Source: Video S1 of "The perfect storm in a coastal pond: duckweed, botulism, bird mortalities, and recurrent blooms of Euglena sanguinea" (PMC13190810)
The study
The authors investigate a freshwater pond, A Congorza (Cangas, Galicia), covered by duckweed (Lemna minor), where a red scum appears in summer and mallards have died. They use microscopy, single-cell sequencing, pigment and toxin analyses, and water-quality measurements.

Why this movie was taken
It accompanies the light-microscope description of the surface scum. The supplement labels it as footage of the Euglena sanguinea bloom in the pond. It is a natural field sample, not a culture, so other organisms and debris may be present. There is no experimental treatment and no fluorescent marker: this is colour transmitted-light microscopy, single panel. Colours are natural; red in this species comes from carotenoids such as astaxanthin, green from chlorophyll. The paper's microscope was a Nikon Eclipse Ts2 inverted with a 4K camera. Magnification, sampling date, frame interval and whether the footage is real time are not stated; no scale bar or clock is visible in the two frames checked.

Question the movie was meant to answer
What do the cells in the coloured surface scum look like, in shape, colour and arrangement, and what, if anything, do they do over time?

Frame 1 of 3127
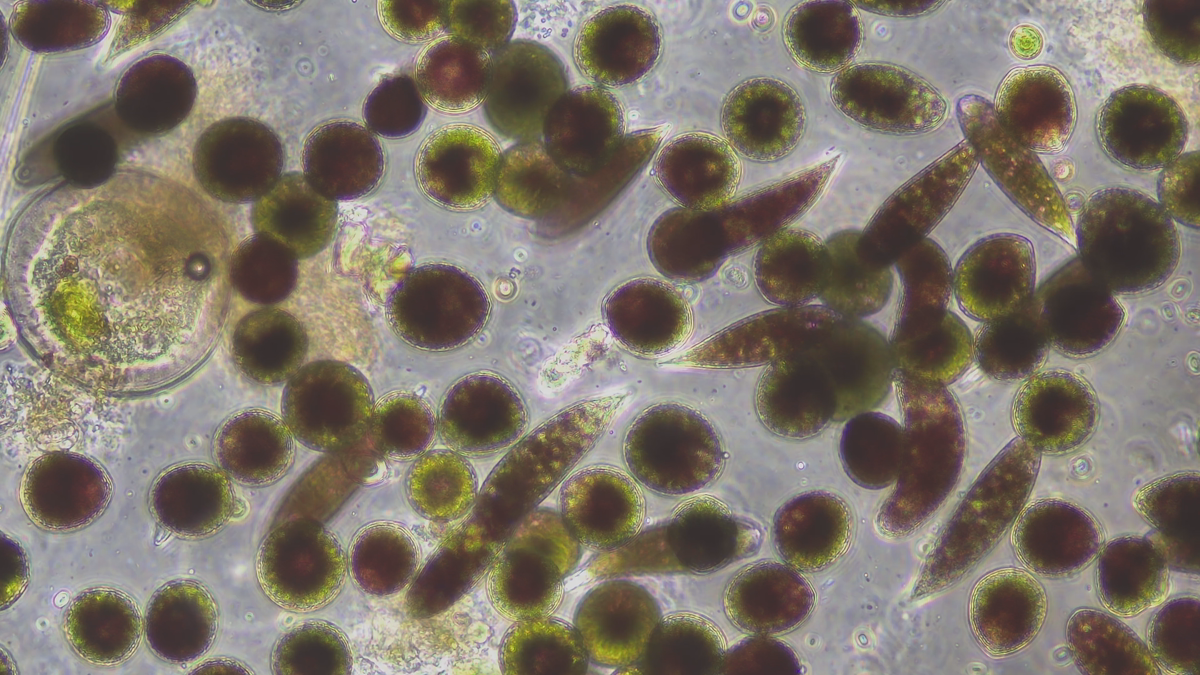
These are mostly *Euglena sanguinea*, single-celled flagellates from the scum, caught in two main shapes. Each cell is bounded by a pellicle, a layer of interlocking protein strips over microtubules. In euglenids generally, sliding between strips lets a cell round up, bend or stretch (metaboly), while an emergent flagellum drives swimming. Chloroplasts feed the cell, and carotenoids such as astaxanthin, held in lipid droplets, screen them from strong light. In earlier work on this species, these droplets spread outward in bright light and gathered centrally in dim light, changing the scum's colour.

Most cells here are rounded, roughly four in five, many with a dense carotenoid-rich core inside a chlorophyll-rich rim. A minority are spindles tapering to a pale tail, with carotenoid along most of the body and chlorophyll showing in patches. Oval and teardrop cells probably lie between these forms. The rounded cells have a clear, double-contoured border, which could be pellicle, thin mucilage or an early cyst wall. Rounding may reflect a resting, palmelloid-like state, or stress from sampling and the slide. I see no definite flagella, and one frame cannot show which cells are active.

The large disc, with a clear round rim, granular contents and a small dark-edged bubble, is probably a shelled (testate) amoeba such as *Arcella*. The chlorophyll-rich patch over it may be a separate cell or something it has eaten. With no treatment applied, the movie tests whether these forms move or interconvert.

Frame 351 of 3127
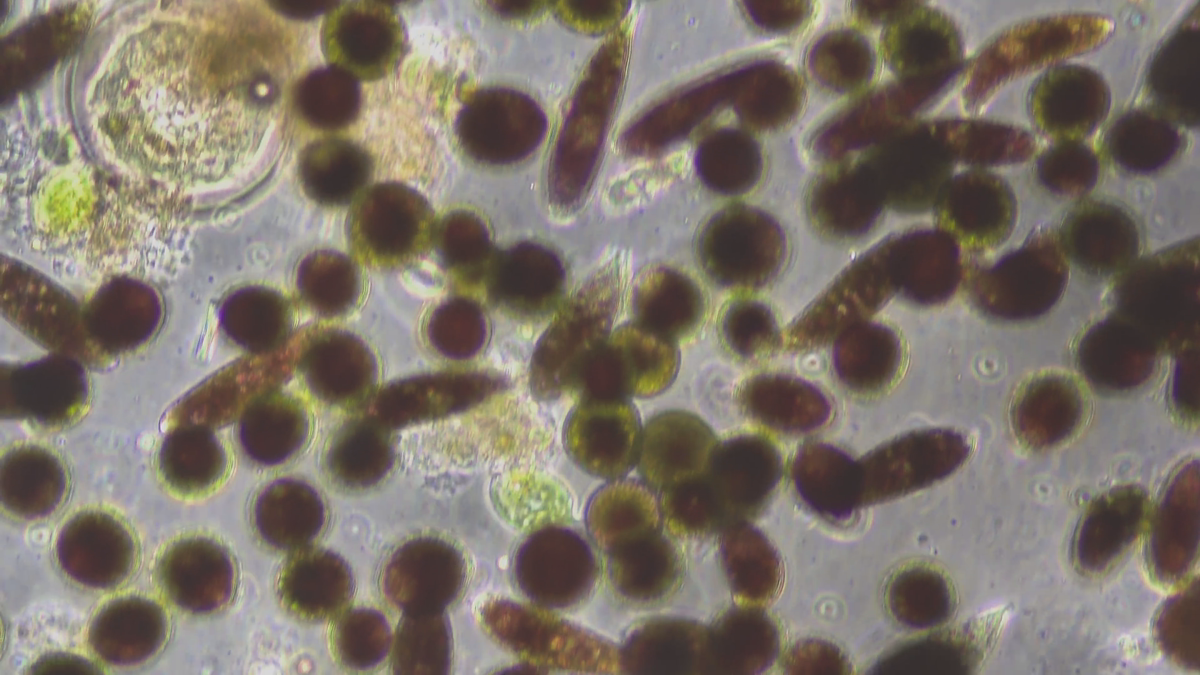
The spindles are swimming or gliding while most rounded cells stay put, but the two shapes are not fixed: one round cell turns into a spindle here. Lying against the edge of the shelled amoeba, a small dark round cell lengthens to an oval, puts out a pale tip beside its round neighbour, and becomes a slim, tailed spindle. It was out of focus and overlapping another cell at first, so tipping from end-on may contribute, but the stepwise stretching favours metaboly. In the opposite direction, a long, carotenoid-rich curved cell bunches its contents into one end until it is a compact, nearly round body on a short neck. Rounding therefore need not mean rest.

Among the travellers, one spindle slides out from beneath a rounded group with its blunt end, presumably the flagellar end, leading and its tail trailing. It advances most of a body length, then slows and pivots beside a resting oval cell. It keeps its outline, which favours flagellar thrust or gliding over metaboly-driven crawling, though no flagellum is resolved.

The chlorophyll-rich patch over the amoeba is a separate motile organism: it shows a broad face, then a thin dark edge, as a flat cell tumbling would (probably *Phacus*), and leaves the shell. The rounded cells' duller rims follow a change of focus and field, so they are not evidence of pigment movement.

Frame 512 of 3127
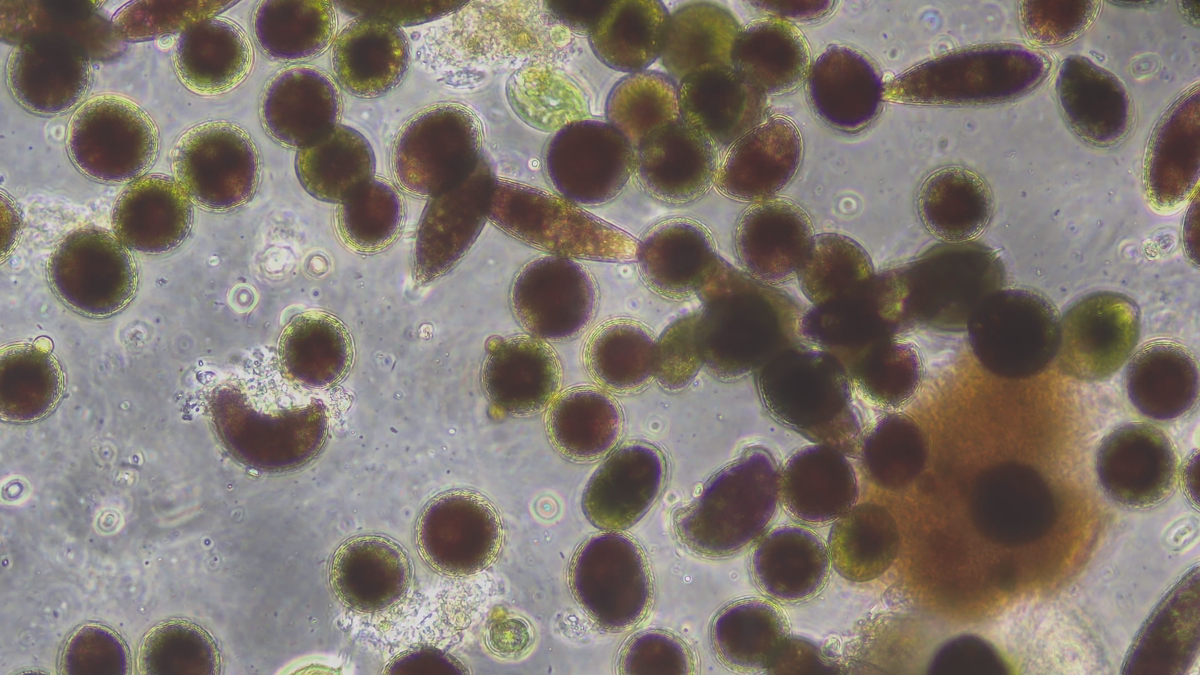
Several cells are now changing shape where they lie, further evidence of metaboly. A curled cell beside debris opens from a tight hook into a broad crescent, and a kidney-shaped cell next to the amber mass turns and broadens. Each stays almost in place, so pellicle strips are probably sliding without yielding much travel. Two darker oval cells also alternate between rounder and longer outlines, though rolling could add to that.

The spindle that overlapped an oval cell has slid outward, blunt end first, exposing its pale tail, which still touches its neighbour. Most spheres remain still and round, and in this stretch none completes a change into a spindle.

Late on, small beads stand out at the edges of two spheres. The clearer one has a chlorophyll tint and sits on the sphere as a low dome before rounding up, so a small alga stuck to the surface is at least as likely as a membrane bleb or expelled material. The amber mass entered as the field moved and stays unchanged; it could be spilled cell contents or another organism.

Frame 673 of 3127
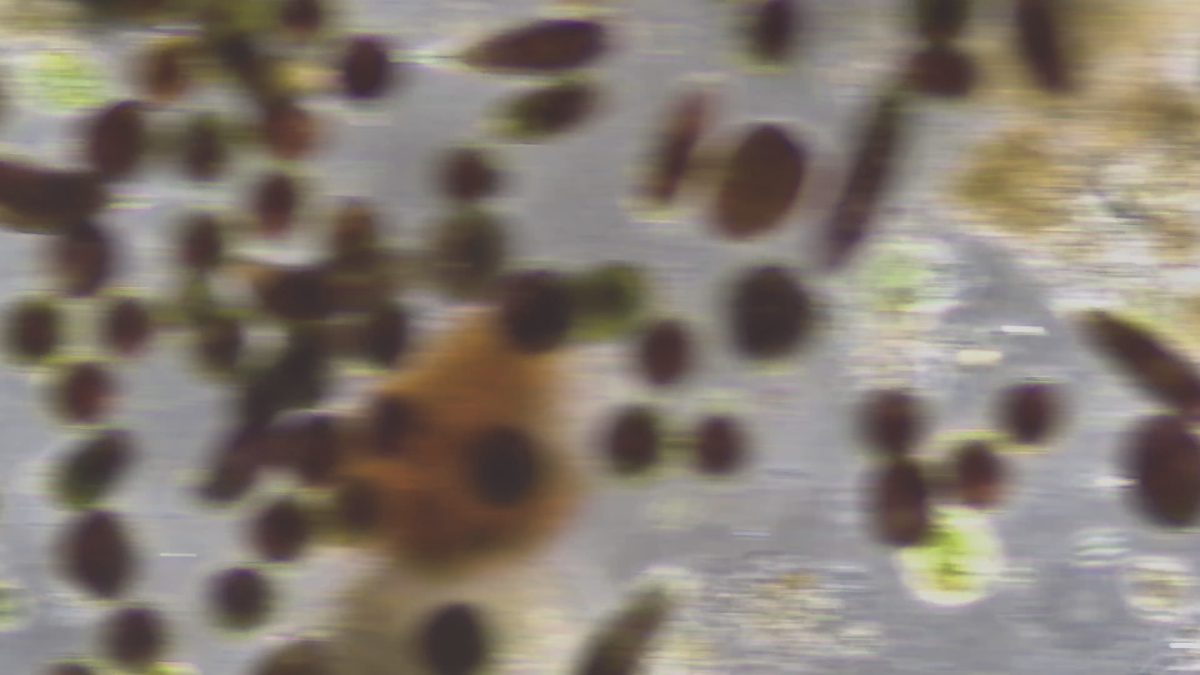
The kidney-shaped cell beside the amber mass gives a very clear example of metaboly. A small bulge at one end lengthens into a narrow, curved lobe that reaches toward its dark neighbour, while the main body slims. The cell barely travels, so it is probably redistributing its contents as pellicle strips slide. This could help a cell work through crowded scum, but I see no net progress. The darker oval cell nearby also narrows and bends.

One of the crossed spindles swings from steep to nearly in line with the other and comes to lie over it, keeping its outline, so it is turning rather than deforming. Near the tailed spindle, an oval cell rotates and slips alongside it. The spheres hold their shape and places, and none converts here.

The best-seen bead from the spheres comes away from its host and moves off as a small, separate round body, leaving the sphere's border smooth and intact. That argues against a bleb still joined to the cell; a small attached alga or a released droplet fits better. The final shared displacement is stage movement, not swimming, and its blur hides cell detail in the new area.

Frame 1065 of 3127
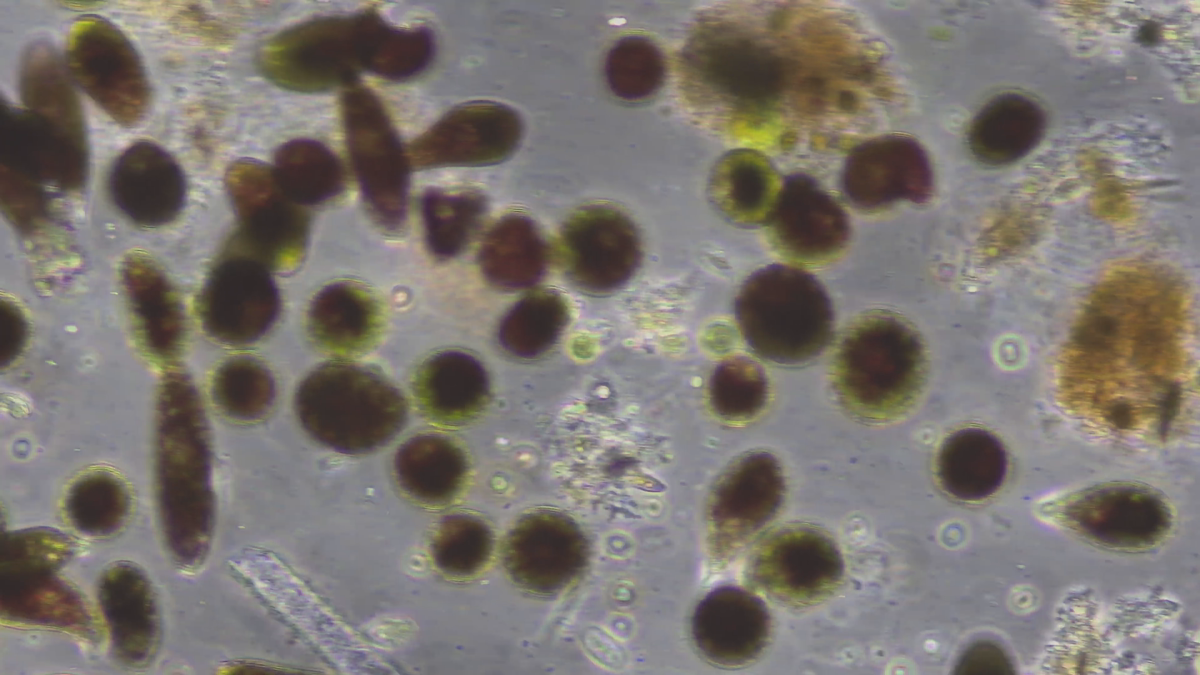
Metaboly is also visible in cells the earlier areas did not show, since the stage has moved and these are mostly different individuals. In a touching dark pair, the rounder cell draws out into an oval while its sausage-shaped partner shortens into a bean. Both stay in contact, so they are probably deforming in place as their pellicle strips slide, although some rolling may contribute. Earlier in the stretch, a cell lying on a sphere draws in its long, pale tail by a third or more while its body stays wide.

A spindle lying beside a tailed cell goes further towards a round form: it shortens to an oval, then becomes nearly round with a carotenoid-rich core and chlorophyll-rich rim. This may be metaboly, but tipping end-on could look similar, and the last step coincides with softer focus. It does not show encystment.

The isolated teardrop cell keeps its tail and place, and most spheres remain round. In sharp focus, several spheres show mottled chlorophyll around the core and a thin double border, consistent with intact cells. The green ovals with thick, clear envelopes are probably other algae.

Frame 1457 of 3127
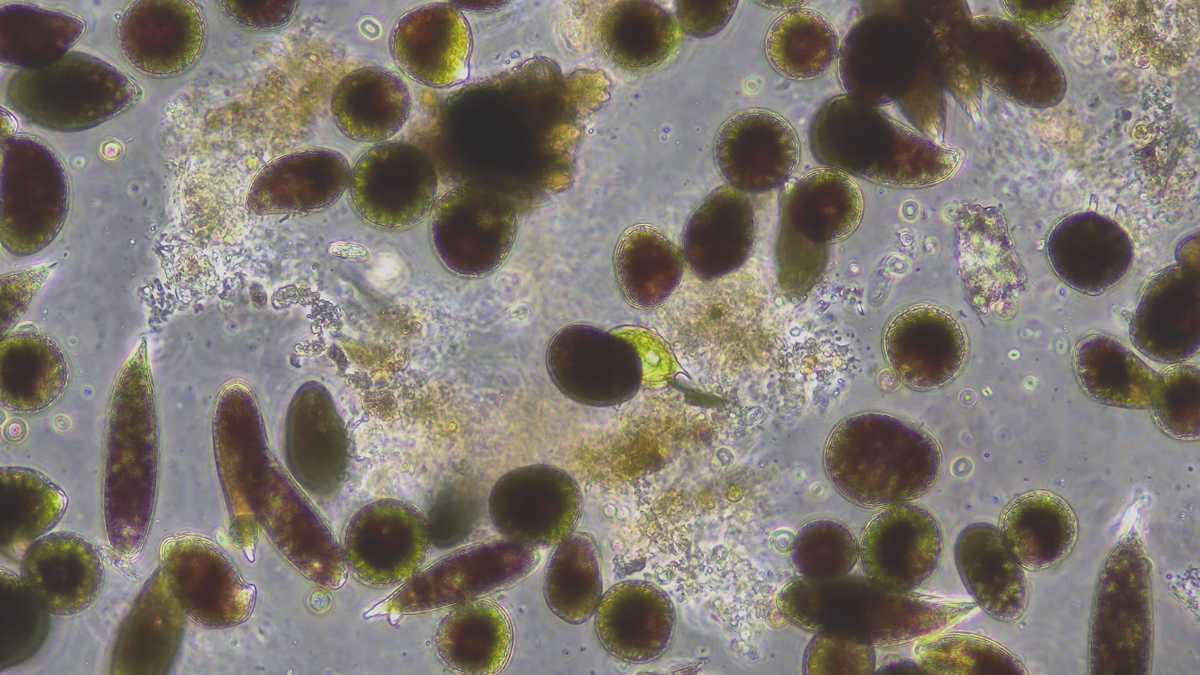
A nearly round cell stretches into a long, curved oval here, one of the clearest round-to-elongated changes so far. The teardrop beside the earlier near-round cell first loses its tail until it is almost circular, then pushes out a pale tip on the other side and elongates steadily. Its length-to-width ratio rises from about 1.1 to 1.9, and it keeps lengthening while moving away from its neighbour. The gradual, growing tip makes simple end-on tipping less likely, so pellicle strips are probably sliding as contents shift. A plump oval among the spheres likewise becomes pointed at both ends.

Other cells go the opposite way. A spindle in the crowded group shortens and swells at its blunt end while its narrow tail stays visible and finally hooks to one side, and an elongated cell above it draws in to a round body with a small pale tip. A mottled oval bends into a crescent against a sphere.

The long spindle that had touched the mottled cell travels roughly half a body length away, blunt end first, its pale tail trailing. Its slow, straight progress fits gliding or weak flagellar thrust.

Most spheres remain still and intact, with granular chlorophyll rims. The bright green, tailed cell lacking red pigment is possibly *Phacus*, another euglenid; it stays in place.

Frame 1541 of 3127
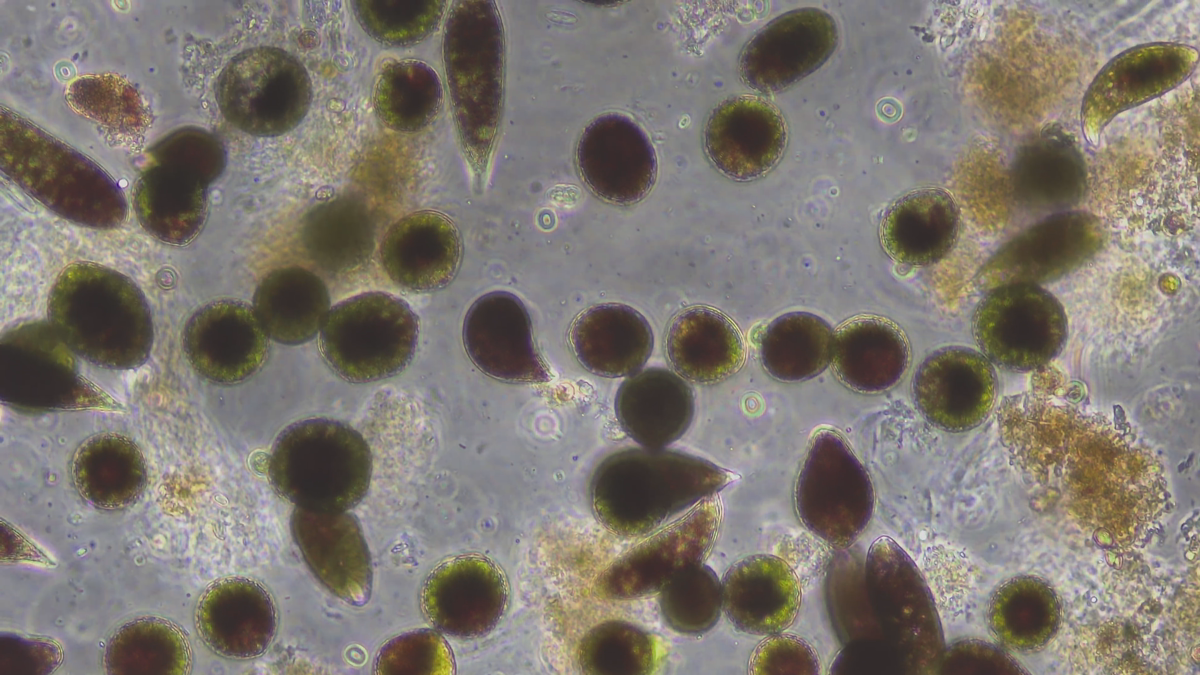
Most cells hold their shape and their places beside neighbours while the stage carries them, so the large displacement is not swimming. The same groups, including touching spheres, cross the field intact.

Two tailed cells do change on their own. A comma-shaped cell at the end of a row of spheres draws in slightly, its body broadening while its curved tail stays visible, which suggests mild metaboly. Below the row, a pointed cell swings its tapered end around and looks fuller; this is probably turning plus some deformation, with almost no travel.

A cell beside the amber mass keeps carotenoid on one side and chlorophyll on the other while it remains in view. Pigments can therefore be segregated sideways as well as into core and rim, but I see no pigment migrating. A pale, granular sphere in the new area may be a degenerating *Euglena* or another organism. No sphere elongates or opens.

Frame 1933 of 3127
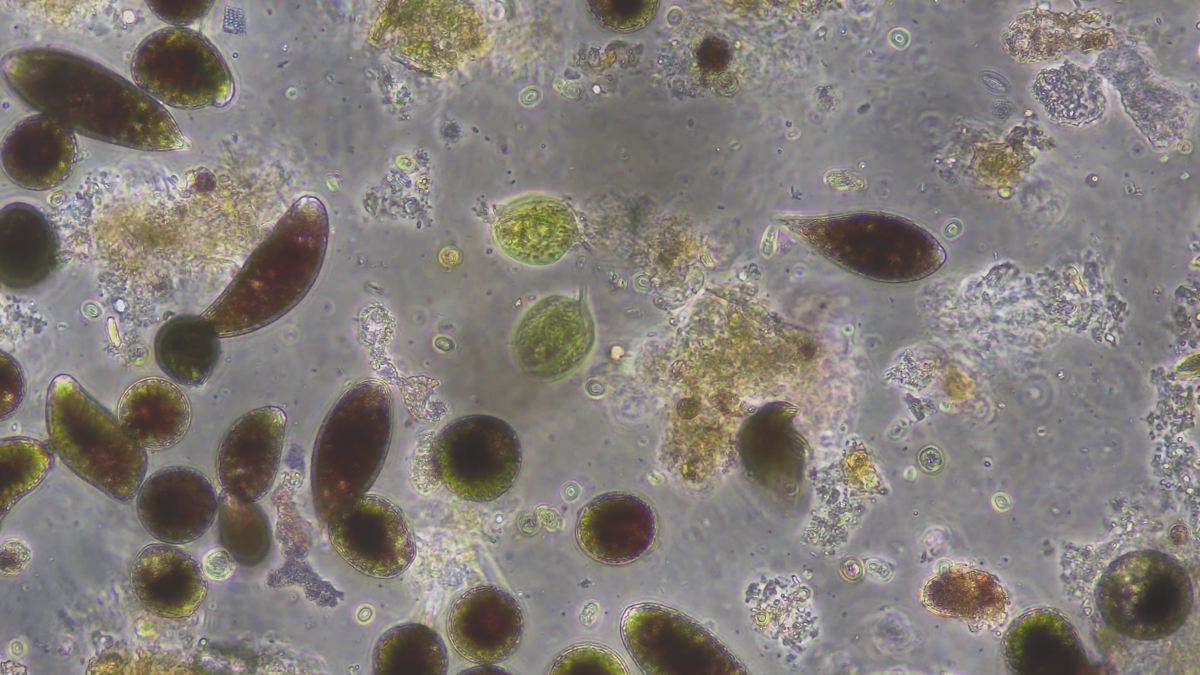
More rounded cells lengthen within this stretch. In the row of round cells, two neighbours draw out into ovals, each with a paler, pointed end, while others beside them stay round. A darker round cell just below the row also stretches into a mottled spindle. This adds to the round-to-elongated changes seen before, probably by pellicle strips sliding, though tipping from end-on could contribute.

The comma-shaped cell at the row's end goes both ways, contracting until only a small pale tip remains, then stretching into an oblong. An oval cell nearby also shortens before lengthening to a point. Such reversals favour metaboly over one-way encystment, so a round outline here is often a passing shape rather than a resting state.

After the stage moves, a nearly round cell beside amber debris becomes oval with a hooked tip, though it is out of focus. The pale granular sphere and ragged red body stay unchanged and are possibly dying cells or remains. Two green, tailed cells resemble *Phacus*.

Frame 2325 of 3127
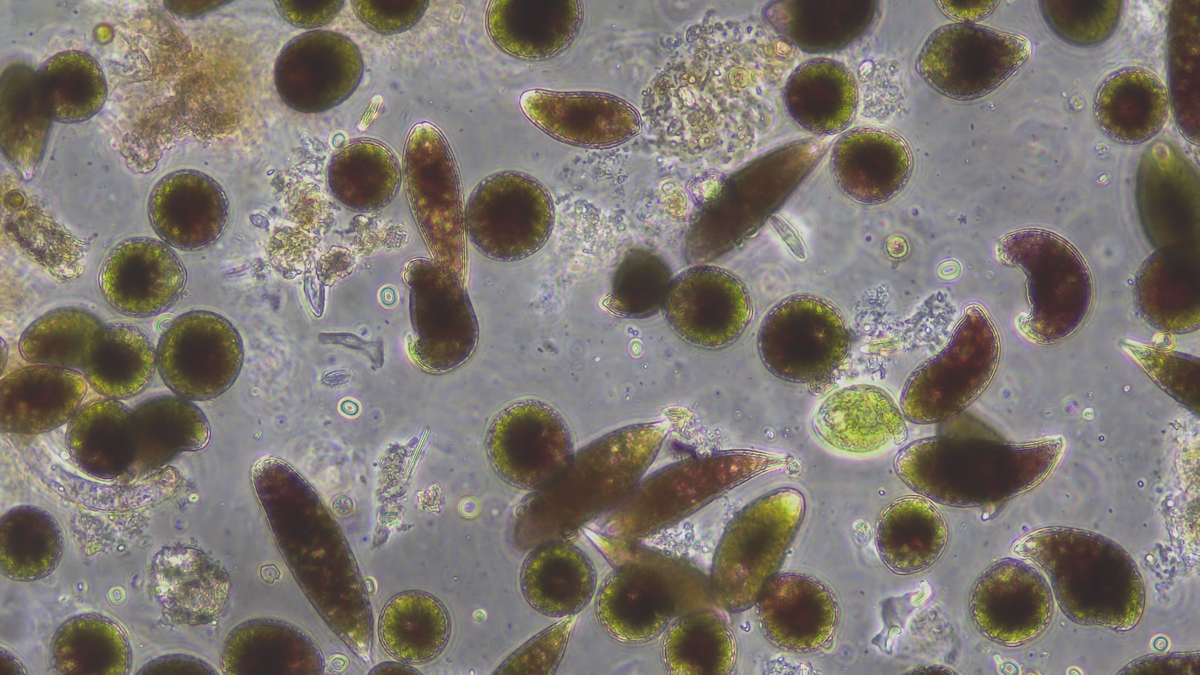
Individual cells continue to change between rounded and elongated forms in both directions, strong evidence that much of the shape range reflects reversible metaboly. Beside the large granular clump, a short, nearly round cell with a pale tip draws out stepwise into a slender spindle. Further along, a long curved cell touching a sphere shortens through a teardrop until it is almost round, with only a small pale hook left. Both stay close to their neighbours, so pellicle strips are probably sliding as contents shift, with little travel. The retained tip makes simple end-on tipping less likely.

Below a spindle, a plump, pointed cell stretches into an oblong with bent ends, and a crescent curls more tightly as it parts slightly from its partner.

The smooth, double-bordered spheres keep their form and places. There may be two kinds of round cell: briefly contracted ones that keep a tip, and spheres that are truly resting. The division is uncertain, because earlier round cells without an obvious tip also lengthened. I see no pigment migration inside either kind.

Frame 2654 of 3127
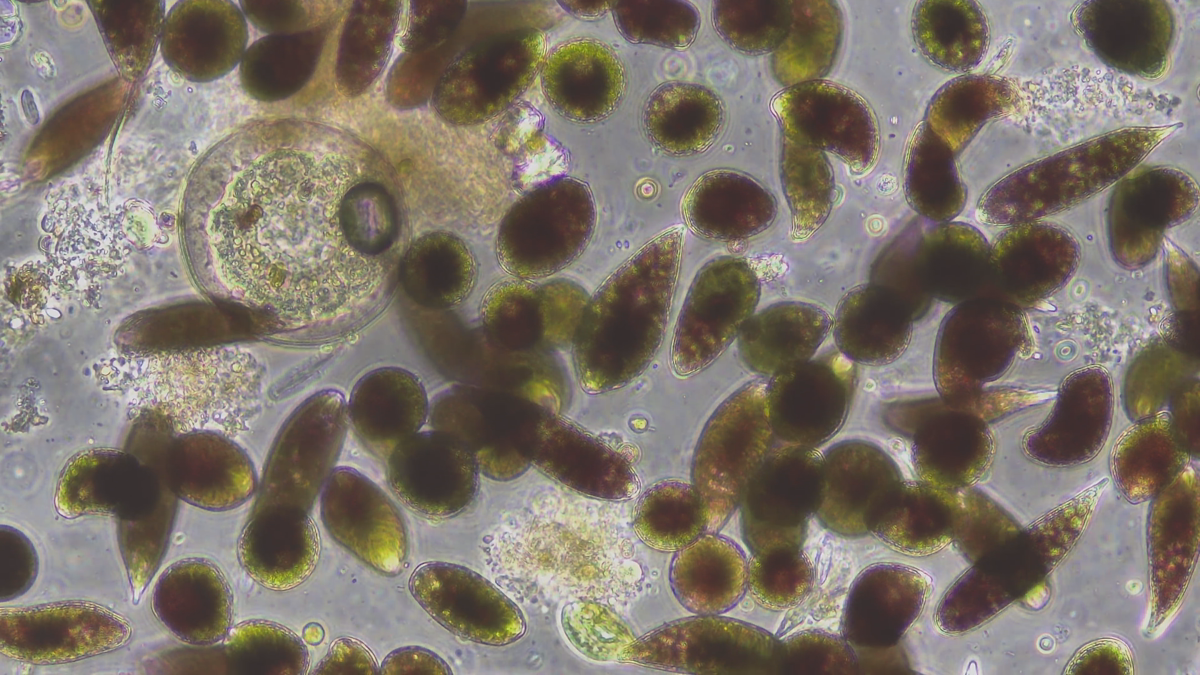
The stage has come back to the starting field, and its *Euglena* are now far more often elongated. The large disc is the same shelled amoeba, probably *Arcella*, recognisable by the fuzzy amber material and bright debris beside it. Around it about four in five cells were round at the start; now roughly half are tailed, oval or bent. Spindles glide too little to refill the field quickly, and single cells have been seen lengthening, so many residents have probably unrounded. Recovery from sampling, or warmth and light on the slide, could explain that; neither is tested.

The amoeba's dark-edged sphere is now more than twice as wide, although the shell is the same size. It is probably a gas bubble, which *Arcella* is known to use for buoyancy. Brown inclusions shift within the granular cytoplasm, so the amoeba is alive. I see no pseudopods and no *Euglena* being eaten; a spindle overlapping the rim slides slightly outward.

Reshaping continues meanwhile. A yellow-green oval turns, then arches over neighbouring spheres, and a plump, hooked cell beside a sphere straightens into a long oval. One of the paired spindles swings nearly level with its outline intact and slips away from its partner. The smooth spheres I could follow stay closed and in place.

